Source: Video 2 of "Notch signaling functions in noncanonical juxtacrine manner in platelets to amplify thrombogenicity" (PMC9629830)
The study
The authors ask whether Notch signalling operates in platelets, which have no nucleus, and whether it matters for platelet activation and thrombosis. They use human platelets and blood, and living mice given DAPT, an inhibitor of γ-secretase (the protease that cleaves Notch receptors), or vehicle.

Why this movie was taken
It is the vehicle (control) animal, to be compared with a DAPT-treated one (50 mg/kg) in a separate movie. Anaesthetised Swiss albino mouse, 4-5 weeks old, with the mesentery exposed. Circulating platelets are labelled green with a DyLight 488 anti-GPIbβ antibody injected into the retro-orbital plexus. A mesenteric arteriole (those chosen were 100-150 µm wide) was injured by laying on filter paper soaked in 10% ferric chloride for 3 min, then imaged by epifluorescence video microscopy for 40 min or until occlusion. Single panel; no clock, scale bar or labels visible in the two frames seen. Frame interval not stated; many frames are duplicates. Whether the film starts before or after injury is not stated.

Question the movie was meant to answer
How does the platelet signal in the injured vessel change over time, where, and how fast, in a vehicle-treated mouse?

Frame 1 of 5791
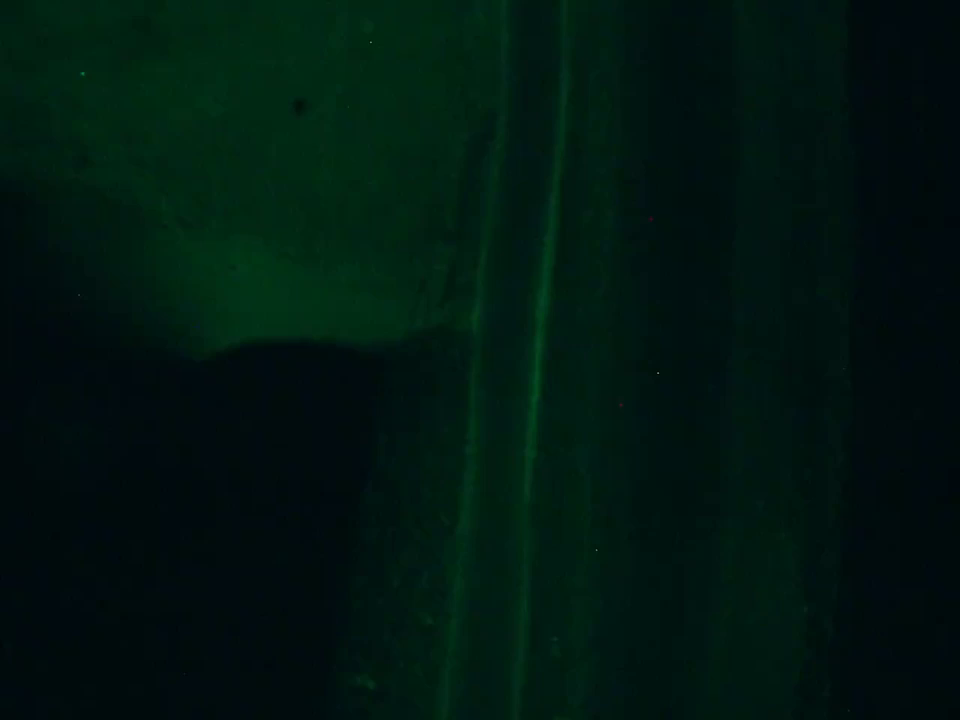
The vessel crossing this mesentery is an arteriole: a muscular tube lined by endothelium that normally keeps platelets from sticking, by releasing nitric oxide and prostacyclin and by covering the collagen beneath. Circulating platelets carry the anti-GPIbβ label, which binds a subunit of the GPIb-IX-V complex, their receptor for von Willebrand factor. Because the label marks platelets whether resting or activated, a local rise in signal means platelets are gathering there, not that they have activated. In other work, ferric chloride injures the endothelium through iron-driven oxidation and red-cell damage; platelets then adhere, release ADP and thromboxane, and recruit more platelets while thrombin forms fibrin. The experiment asks how fast that sequence proceeds with γ-secretase left active, as the baseline for DAPT.

At this moment the arteriole holds no visible thrombus. Its lumen is evenly dim between two thin, smooth wall lines, as expected if platelets are dispersed and moving too fast to resolve. The continuous wall glow is probably elastic and collagen autofluorescence, although a thin layer of adherent platelets cannot be excluded. The wide, faint band alongside may be the paired venule, and the diffusely glowing tissue is probably fat or gut. An open lumen fits either an uninjured vessel or one just injured.

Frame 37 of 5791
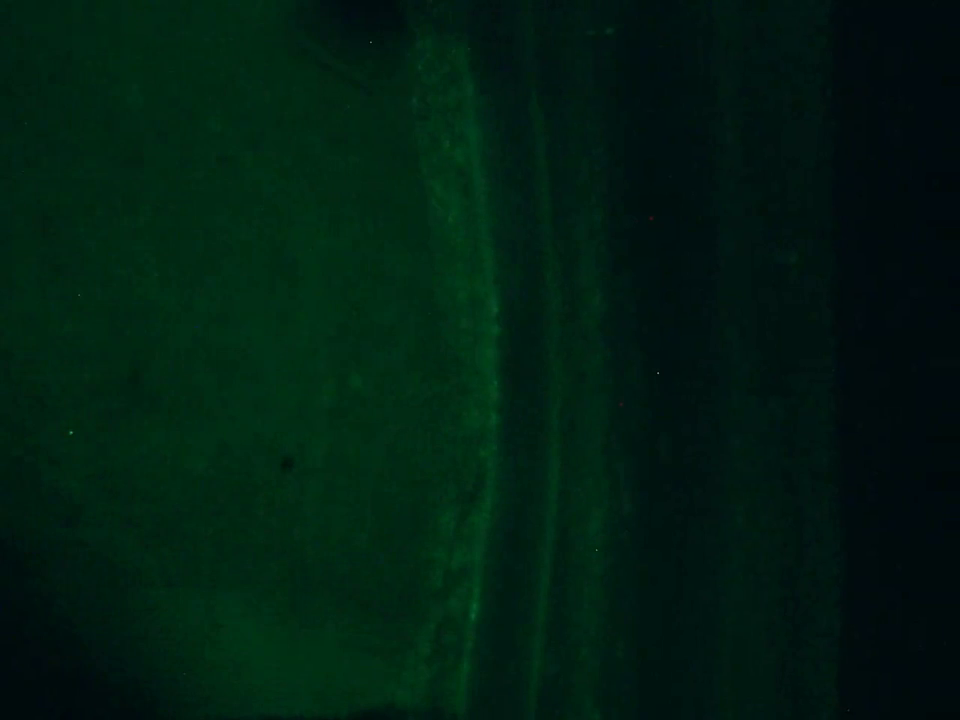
The arteriole still carries blood through an open lumen, with no platelet thrombus in the stretch now in view. The tissue has slid along the vessel axis as a unit, dark fleck and all, so the view has been moved to a neighbouring segment. The larger area of glowing tissue is therefore not platelet recruitment.

Along the wall facing that tissue, a grainy band with a few brighter points now stands out, while the opposite wall looks fainter. The band lies mostly outside the wall line, so it is more likely perivascular connective tissue or fat. Small platelet clusters on the endothelium could produce the brightest points, and would be expected as the first step after injury, but a focus shift during the move could also reveal existing texture. Only points that persist and grow at one site would show that platelets are being captured. Until then, this remains baseline, and it does not show whether ferric chloride has been applied.

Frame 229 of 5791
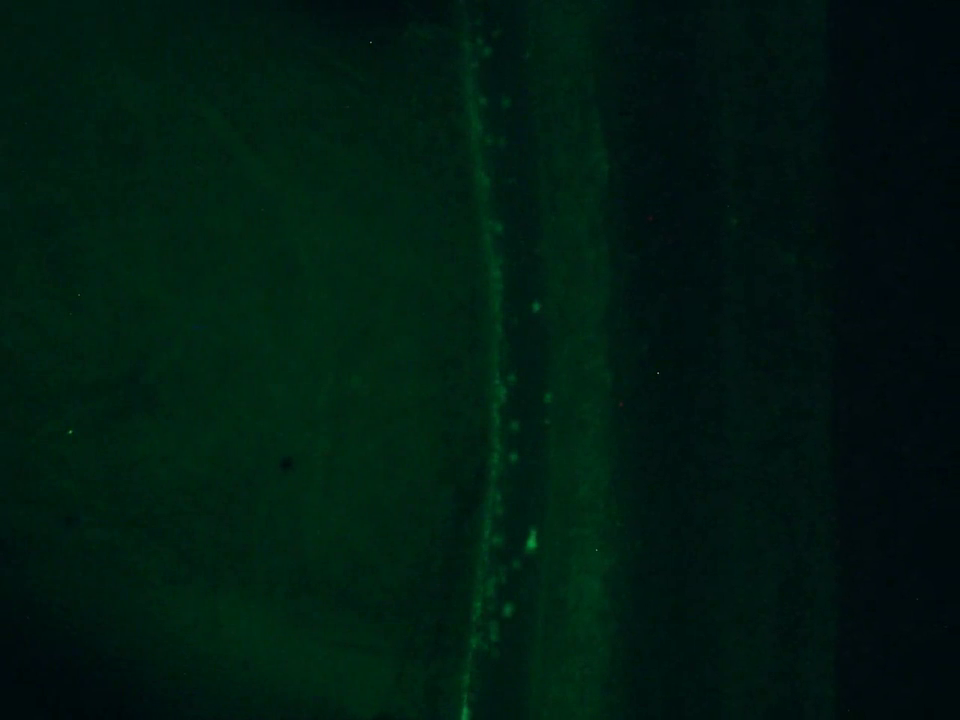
Platelets are now being captured in this arteriole, the first clear sign that its endothelium has lost its non-adhesive state, so ferric chloride injury has probably already occurred. Beads of anti-GPIbβ signal first line the tissue-facing wall, then separate foci appear across the lumen's outline. Several hold their place against the flow, so they must be attached, probably to the near or far wall seen face-on. Most look broader than a single platelet, suggesting small aggregates, although blur enlarges them and platelet-coated leukocytes are possible.

Attachment is still unstable: one focus near the opposite wall brightens and then shrinks while another downstream or upstream of it enlarges, and an early bright wall cluster fades. Platelets are probably joining through GPIb–von Willebrand factor and integrin αIIbβ3 bonds, while shear strips off loosely held ones. The lumen remains mostly open. Refocusing dims the opposite wall and surrounding texture, but cannot explain individual foci growing and shrinking, so the earlier baseline reading no longer holds.

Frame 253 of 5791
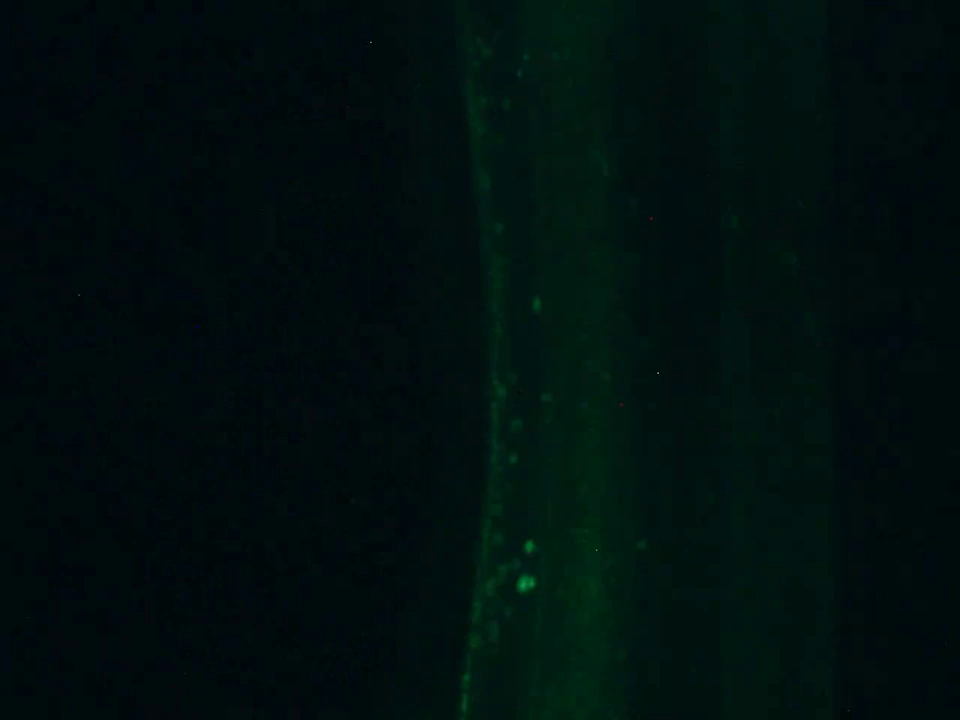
Platelets are still being held on the injured wall, but the attached population is being remodelled rather than simply growing. Two foci in the lumen keep their exact positions against the flow, so their bonds hold under shear. Lower down, the elongated aggregate shrinks to a compact spot, and a larger, brighter one now sits just beside it along the vessel axis. Either part of the first aggregate broke off and was recaptured, or fresh platelets built a new one; the frames do not separate these. Small foci between it and the wall also shift, and most of the lumen stays open.

The light was interrupted, so time may be missing and the overall dimming is not platelet loss. With the light restored, the neighbouring tissue has gone dark while the broad band beside the foci still glows, so that tissue glow was probably not platelet label. The band starts where the arteriole's opposite wall line ran, so it is more likely tissue or labelled blood next to the arteriole, perhaps in the paired venule, than part of the same lumen.

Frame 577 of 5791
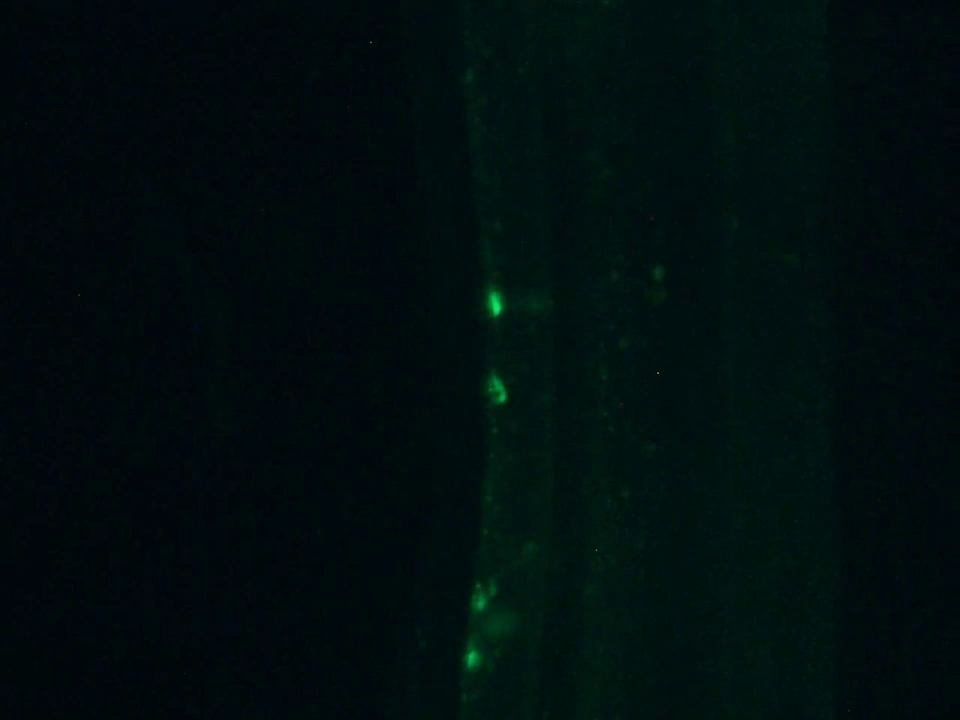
Platelets are moving from scattered, short-lived attachment to building larger thrombi at a few fixed sites on the injured wall. The bright lumen aggregates of the last note are soon gone, probably embolised, so their bonds held only briefly, leaving small beads along the wall. One bead site there then swells into a thrombus many times its size and persists, changing shape. A lower wall site enlarges, shrinks and enlarges again, as expected when recruitment and shear loss compete. By now another thrombus has formed above and a clumped group below, some with hazy extensions into the lumen, perhaps loosely packed or out-of-focus platelets.

Local ADP, thromboxane and thrombin probably favour regrowth at these sites, though the label cannot show activation or fibrin. Smaller foci also come and go along the far side of the broad band, where a darker channel begins. Platelets therefore stick briefly there too, most likely on the near wall of a companion venule that was also exposed to ferric chloride, since the arteriole's own opposite wall line is visible between the two sites. The band's gradual dimming could reflect bleaching, focus or fewer passing platelets. The vessel is not occluded by visible thrombus.

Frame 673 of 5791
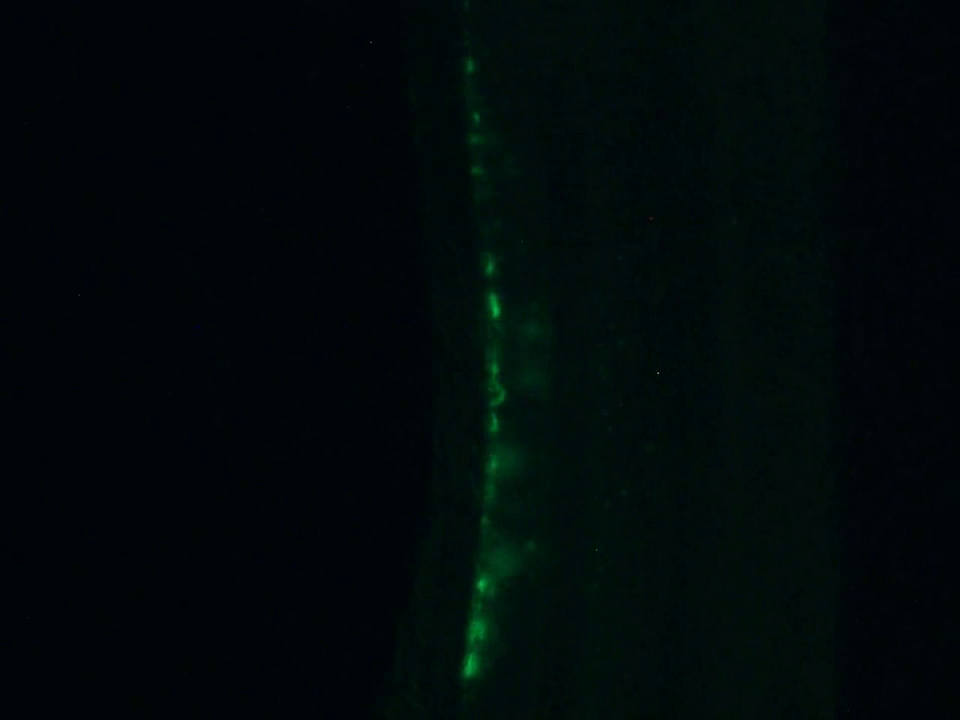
Platelet capture is spreading along the injured wall, while the largest thrombi fail to keep growing. Beads first fill the gap between the upper pair and the lower group, and one becomes a new thrombus as the topmost swells. The top thrombus then shrinks and the new one breaks down into smaller foci, while beads appear farther up, leaving a nearly continuous, uneven row. Exposed collagen and von Willebrand factor probably extend along this wall, so shear removes the outer platelets but the surface recaptures others. The final drop in overall light exaggerates the loss, but the shrinkage began before it.

The second thrombus thins to a hooked outline, perhaps platelets around an unlabelled core of fibrin or red cells. Haze beside the row builds, then partly recedes; it is probably loosely held or out-of-focus platelets on the curved wall. It largely stops at the opposite wall line, as expected if the arteriole's lumen is the narrow channel between these two lines and the broad band lies outside it. No occluding thrombus is visible.

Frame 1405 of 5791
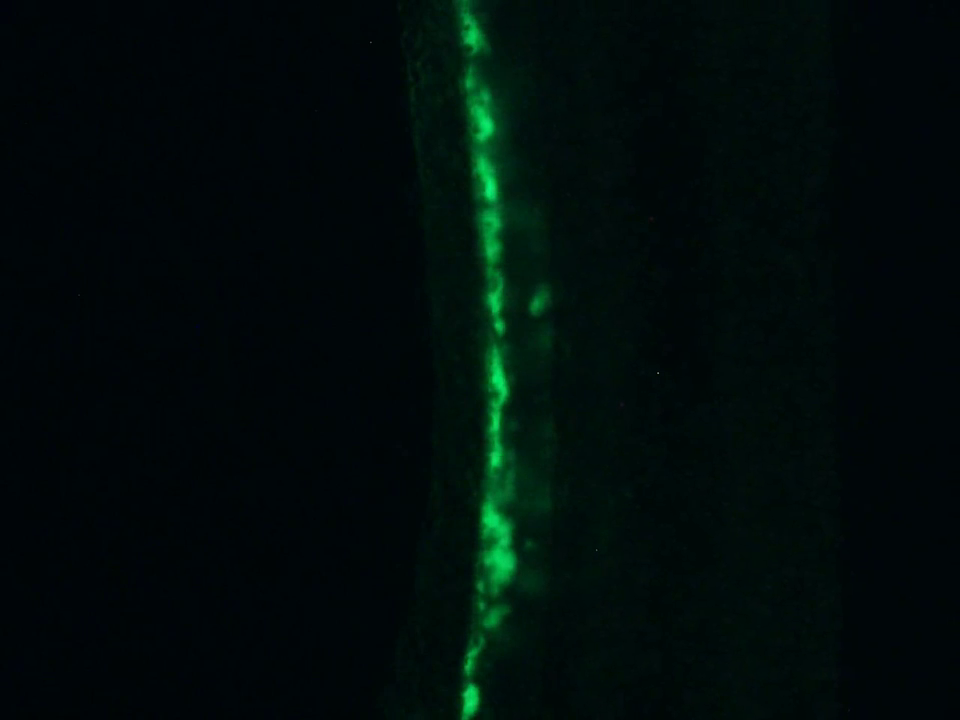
The injured wall has moved from net loss to net accumulation: captured platelets now outnumber those shed, and separate beads have merged into a nearly continuous, uneven mural thrombus. Growth is staggered. The middle beads thicken and join first, while the upper wall stays patchy and fills mostly late. Near the lower end, a bright thrombus grows and then largely disappears, probably embolised, before a broader, lobed one builds just above it. Surrounding tissue stays dark, so brighter illumination does not explain the gain. Platelets already held probably capture others through αIIbβ3–fibrinogen bridges, with fibrin perhaps anchoring the mass, although neither is labelled.

Across a narrow gap, a separate focus appears on the inner line, dims and brightens again at about the same site, suggesting repeated recruitment to the opposite wall. Haze still stops there, and the broad band beyond gains no thrombus, further favouring a narrow vessel over one wide lumen. The thrombus does not visibly bridge this gap, so occlusion is not evident.

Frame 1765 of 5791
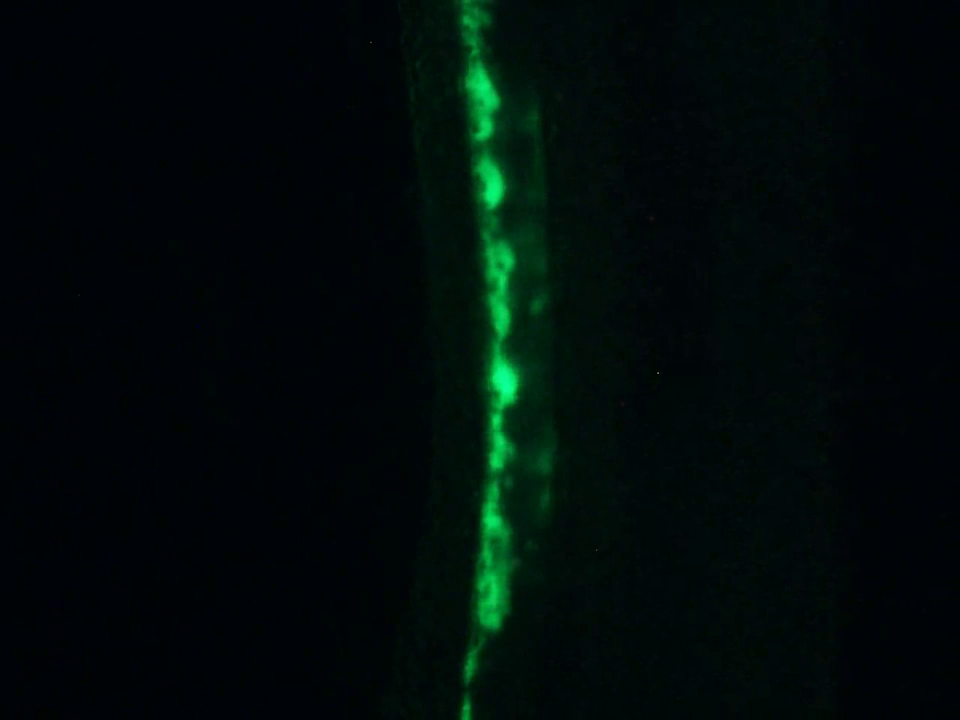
The mural thrombus keeps gaining platelets at first, then turns over more than it grows. Its labelled area rises by about a third until roughly frame 1590, then part of the gain is shed before the overall light falls near 1650, after which it climbs slowly again. The upper part swells and slims early on, and a filled middle stretch then breaks into separate lobes, one a rounded knob that later flattens. Another lobe, just below mid-wall, keeps its site throughout and ends compact and bright. This fits a firmly anchored base carrying looser outer platelets; arterial thrombi elsewhere are described as an activated core under a looser shell [PMC13004377], but this label cannot distinguish them.

Across the gap, a hazy aggregate enlarges over several views and then disappears abruptly, probably embolised, leaving only diffuse haze. The small focus on the inner line stays attached but loses much of its signal while the light is still steady, so it is probably losing platelets; the later fall in light dims it further. Below the lower mass, the row thins to a strand. The gap persists along the vessel, so no occlusion is visible.

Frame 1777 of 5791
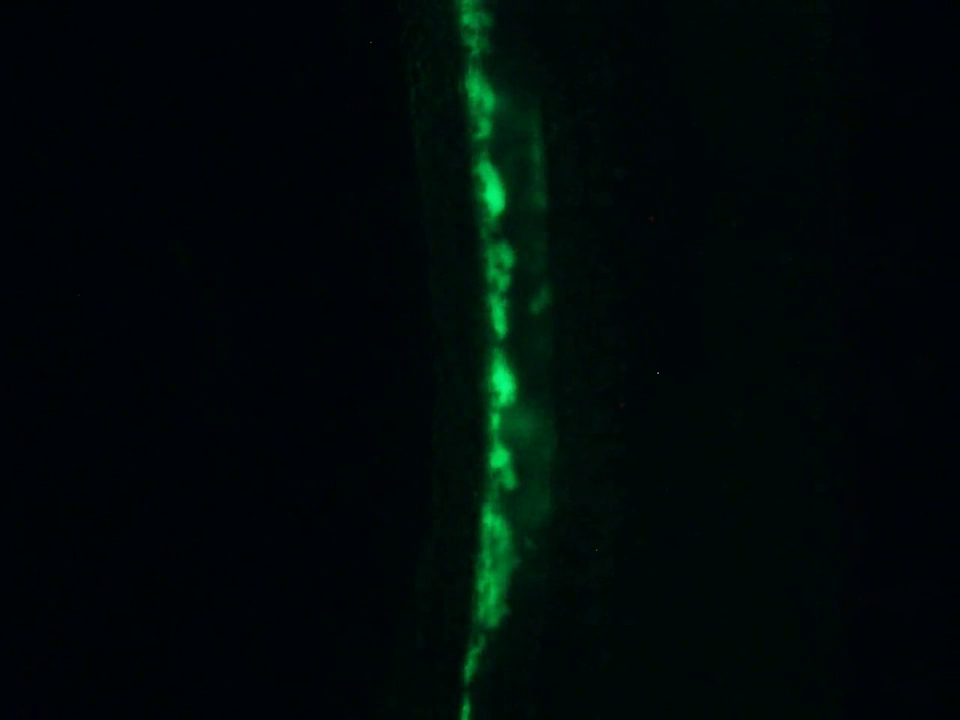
The mural thrombus is still turning over: its anchored sites persist while the weaker links between them lose platelets, and its labelled area falls by about an eighth within some twenty frames. The middle stretch opens into separate, porous lobes, and the strip below the mid-wall lobe thins beside a compact bead with a short tail. The mid-wall lobe and the broad lower mass keep their places, and the light is steady, so the loss is local, most likely outer platelets stripped by shear. The topmost thrombus swells briefly, then slims again, so platelets captured there were not retained.

Across the gap, the small focus on the inner line is now larger, which favours platelets being lost and recaptured at one adhesive site. Just below the mid-wall lobe, haze now spans the gap. It is probably a loose or out-of-focus aggregate on the curved wall, since it is much dimmer than the attached thrombus, so it does not establish occlusion.

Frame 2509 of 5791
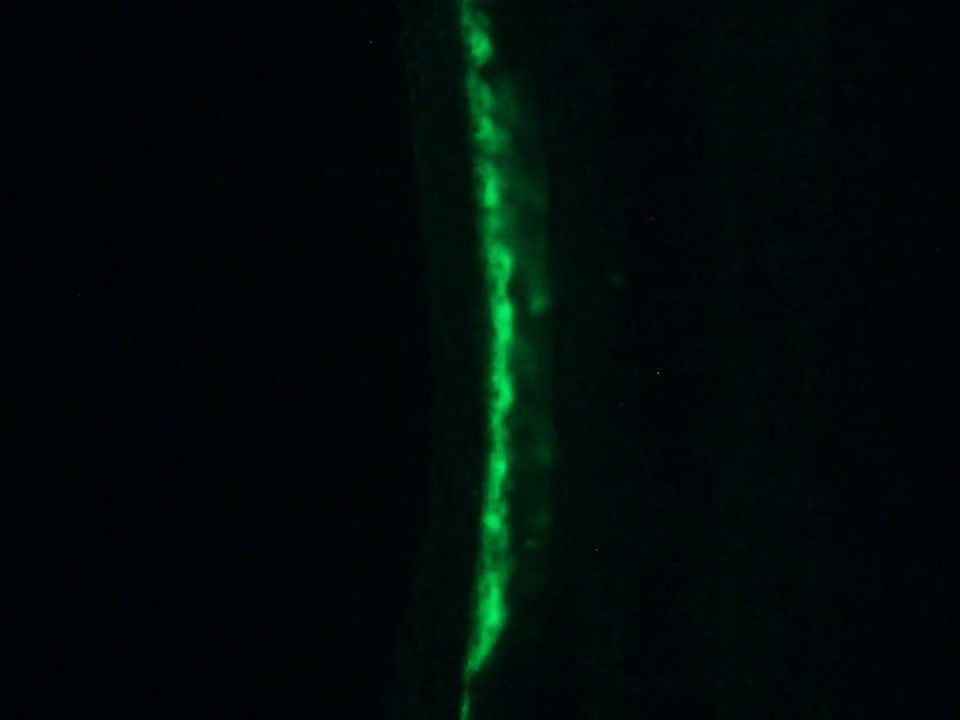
The mural thrombus is consolidating along the injured wall: platelets fill the gaps between lobes, while few of the lobes that protruded into the lumen last, and the total labelled area hardly changes. The mid-wall lobe joins the strip below early, that link thins and refills, and the strip then merges with the lower mass. The stretch above closes last, leaving one low, fairly even ridge. The lower mass slims and tapers farther along the wall, so its platelets are redistributed rather than simply added. Shear probably trims exposed platelets while sheltered gaps retain new ones. Actomyosin contraction of the platelets, perhaps pulling on fibrin, could also compact the ridge, but the label cannot show it.

Across the gap, haze gathers twice. Above the older focus on the inner line it briefly spans from the thrombus to the opposite wall and is then lost together with part of the neighbouring lobe, probably as an embolus. The mid-wall haze likewise clears, returns and recedes, with a small focus appearing briefly on the inner line, so these aggregates are transient and did not occlude the vessel. The older focus keeps its site, and haze lies above it again, suggesting continued capture there.

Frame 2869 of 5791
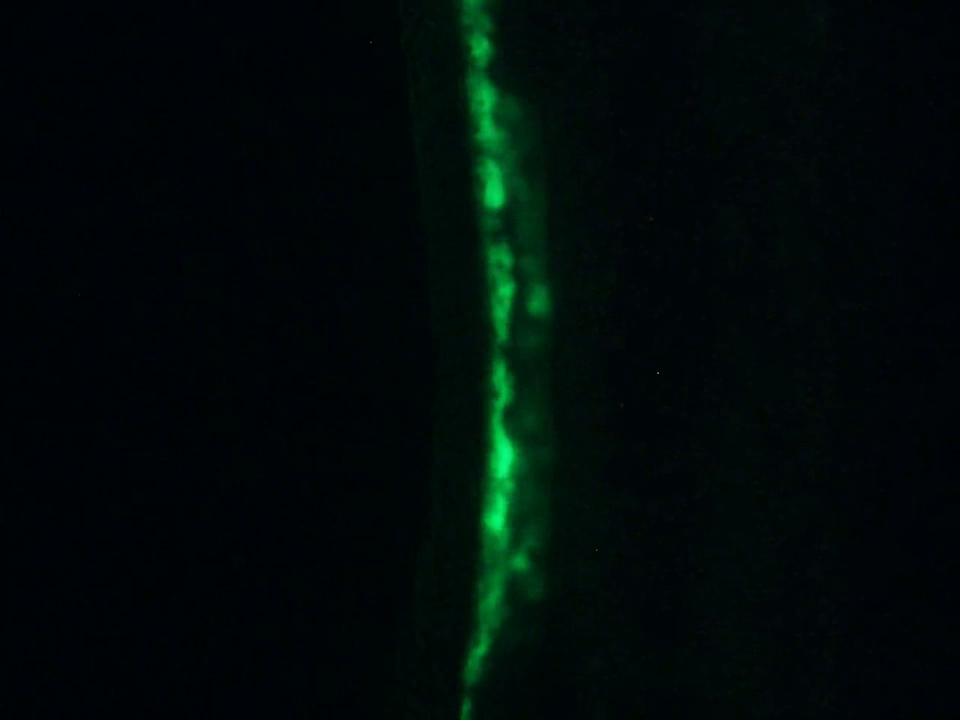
The mural thrombus is breaking up again into lobes, so the even ridge of the last note was a passing state and firm compaction now looks less likely. A mid-wall knob swells and is soon flattened, then breaks open between the lobes. Two mid-wall lobes thicken and brighten late, but most of that gain is lost by now, leaving clear gaps above and between the middle lobes and a thinner, dimmer lower taper. Shear is probably removing recently captured platelets whose αIIbβ3 bonds have not been stabilised, while anchored bases keep recruiting replacements.

Across the gap, the long-lived focus on the inner line gains a hazy aggregate that briefly appears to reach the injured wall, then disappears, probably embolised. The focus survives and is now larger and more compact. Beside the lower mass, a small branched aggregate forms and, unlike earlier transient ones, stays attached while changing shape. The vessel comes closest to bridging here, but the gap reopens, so no lasting occlusion is evident.

